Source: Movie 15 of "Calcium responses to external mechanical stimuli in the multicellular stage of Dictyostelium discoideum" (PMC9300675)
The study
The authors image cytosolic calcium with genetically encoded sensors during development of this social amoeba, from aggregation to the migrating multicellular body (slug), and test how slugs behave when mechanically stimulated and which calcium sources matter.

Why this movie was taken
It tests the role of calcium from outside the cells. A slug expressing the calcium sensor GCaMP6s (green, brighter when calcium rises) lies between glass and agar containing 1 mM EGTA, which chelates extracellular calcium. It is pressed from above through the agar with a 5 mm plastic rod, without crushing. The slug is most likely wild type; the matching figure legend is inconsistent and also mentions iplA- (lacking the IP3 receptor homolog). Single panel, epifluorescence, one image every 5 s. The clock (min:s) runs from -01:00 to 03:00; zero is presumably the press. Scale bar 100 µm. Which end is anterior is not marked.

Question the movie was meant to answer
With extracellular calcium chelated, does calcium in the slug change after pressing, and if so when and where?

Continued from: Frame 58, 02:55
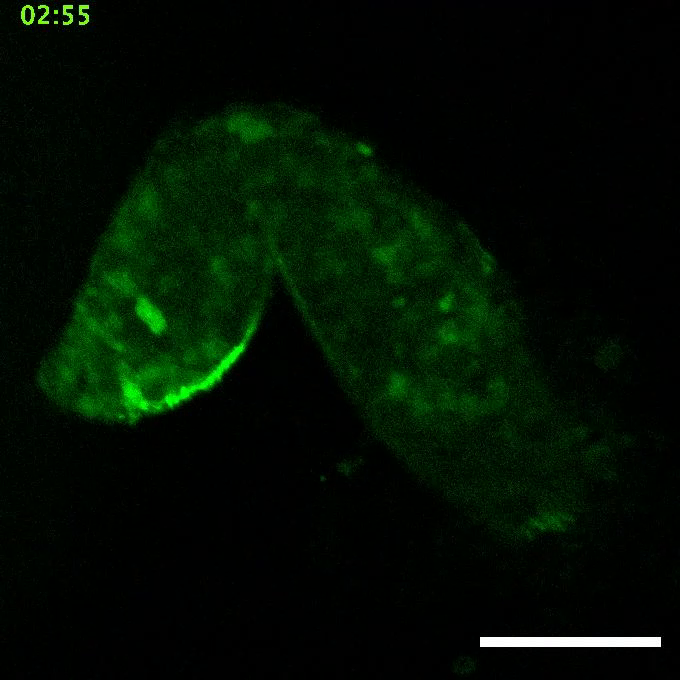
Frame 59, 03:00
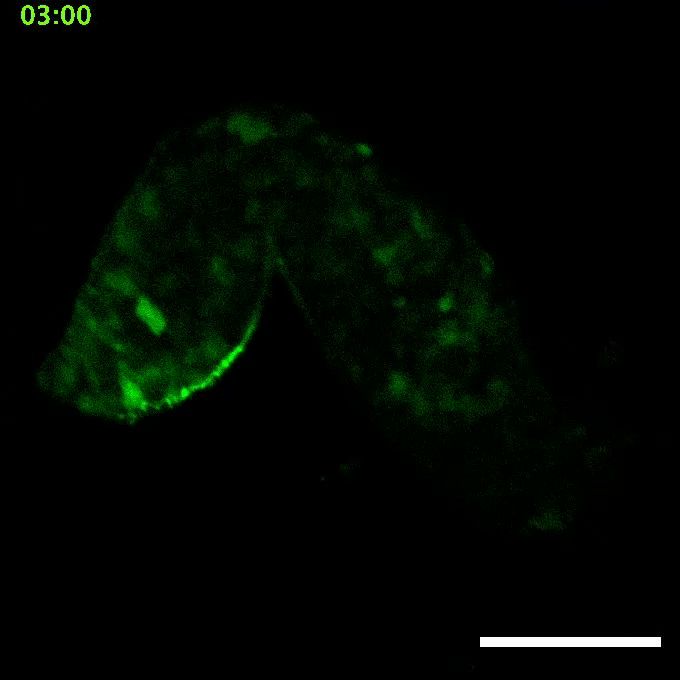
The slug's calcium probably changed little in these last 5 s, although GCaMP6s drops abruptly throughout the body. Cells had been clearing calcium in small steps, so a sudden acceleration everywhere at once is unlikely. Loose material outside the slug and the flank line fade too, and the diffuse haze is lost more than the bright cells, as when background light or focus changes. This resembles the pre-press dimming, so the final frame cannot show that calcium has returned to rest.

The elongated patch, the cells at the bend and the rear mosaic keep their places and stand out more clearly against the lost haze. That contrast is not a new difference between cells: it shows where calcium was still elevated, or sensor denser, before the light changed. The wedge beside the flank line persists without recruiting neighbours. The outline does not spring back, so there is no visible sign of released pressure. Overall, chelating outside calcium did not abolish the delayed, front-biased transient; stores probably contribute, but residual entry remains possible, and this one slug cannot show how far EGTA weakened the response.

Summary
A slug is a sheathed body of packed amoebae, each holding cytosolic calcium low by pumping it out or into stores. Before the presumed press at 00:00, this slug stayed quiet; the GCaMP6s dimming around -00:20 was probably optical. By 00:05 its cells had spread sideways as one flattened body, each arm nearly half as wide again, and the signal only returned to its level before the dimming. About 15 s after zero, a small spot brightened near the presumed front. By 00:25 most of that arm was responding, and by 00:35 scattered rear-arm cells had joined. The front peaked around 01:00 at the display limit, the outer rear arm around 01:05-01:10 and cells further back around 01:20, while the inner bend lagged and the far rear barely responded. Calcium then fell in place, in the same front-to-rear order, as expected if pumping outpaced release or entry. By 02:55 recovery was slow and incomplete. The drop at 03:00 is probably optical.

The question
Yes, calcium rose after pressing despite EGTA. The response began at about 00:15, spread through the arm near the presumed front by 00:25, reached the rear arm by 00:35, peaked between about 01:00 and 01:20 depending on position and mostly faded by 02:55. It was strongest behind the presumed tip and patchy past the bend. The 00:05, 00:50 and 01:45 frames show the sequence; the steady outline after 00:05 argues against flattening as the cause. Compared with the slug pressed without EGTA (Supplementary Video 12), the response was slower: body-average signal reached half its rise by about 00:35 rather than 00:20, peaked at about 01:05 rather than 00:35, and fell halfway by about 02:00 rather than 01:15. This is one slug of each kind, and display limits prevent comparing their size. The movie answers when and where clearly, but the role of outside calcium only partly. Stores are a likely source, yet EGTA's reach is unknown and the genotype is uncertain. In single squashed amoebae EGTA abolished the rise, which needed Piezo (PMC7007555), so the slug either draws on another source or is incompletely chelated.

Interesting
The rise began some 10 s after visible flattening and lasted minutes. This could reflect a slow chemical step before store release, or entry slowed by scarce outside calcium. I am confident of the delay, not its cause. Faster imaging with and without EGTA, in wild-type, iplA- and pzoA- slugs, would test it.

The response was ordered along the body. Half-rise came at about 33-36 s in the front arm, about 37-40 s just past the bend and about 47-54 s further back, over a strong cell-to-cell mosaic. A relay is possible, since in Supplementary Video 13 a needle at the tip starts a rise that moves down the front of the slug; but the bend rose no earlier than the cells beyond it, so graded sensitivity or pressure could do the same. Prestalk and prespore markers and local pressing under EGTA would help.

Some cells recovered slowly. At 02:55 the elongated patch was still about twice its 00:05 level, its surroundings about a third above theirs, and cells at the bend, inconspicuous at 00:05, remained bright. Extra sensor alone cannot explain this; slow clearance or continued release is likelier, though a focus shift is possible. Longer confocal, ratiometric imaging and a second press could distinguish these.

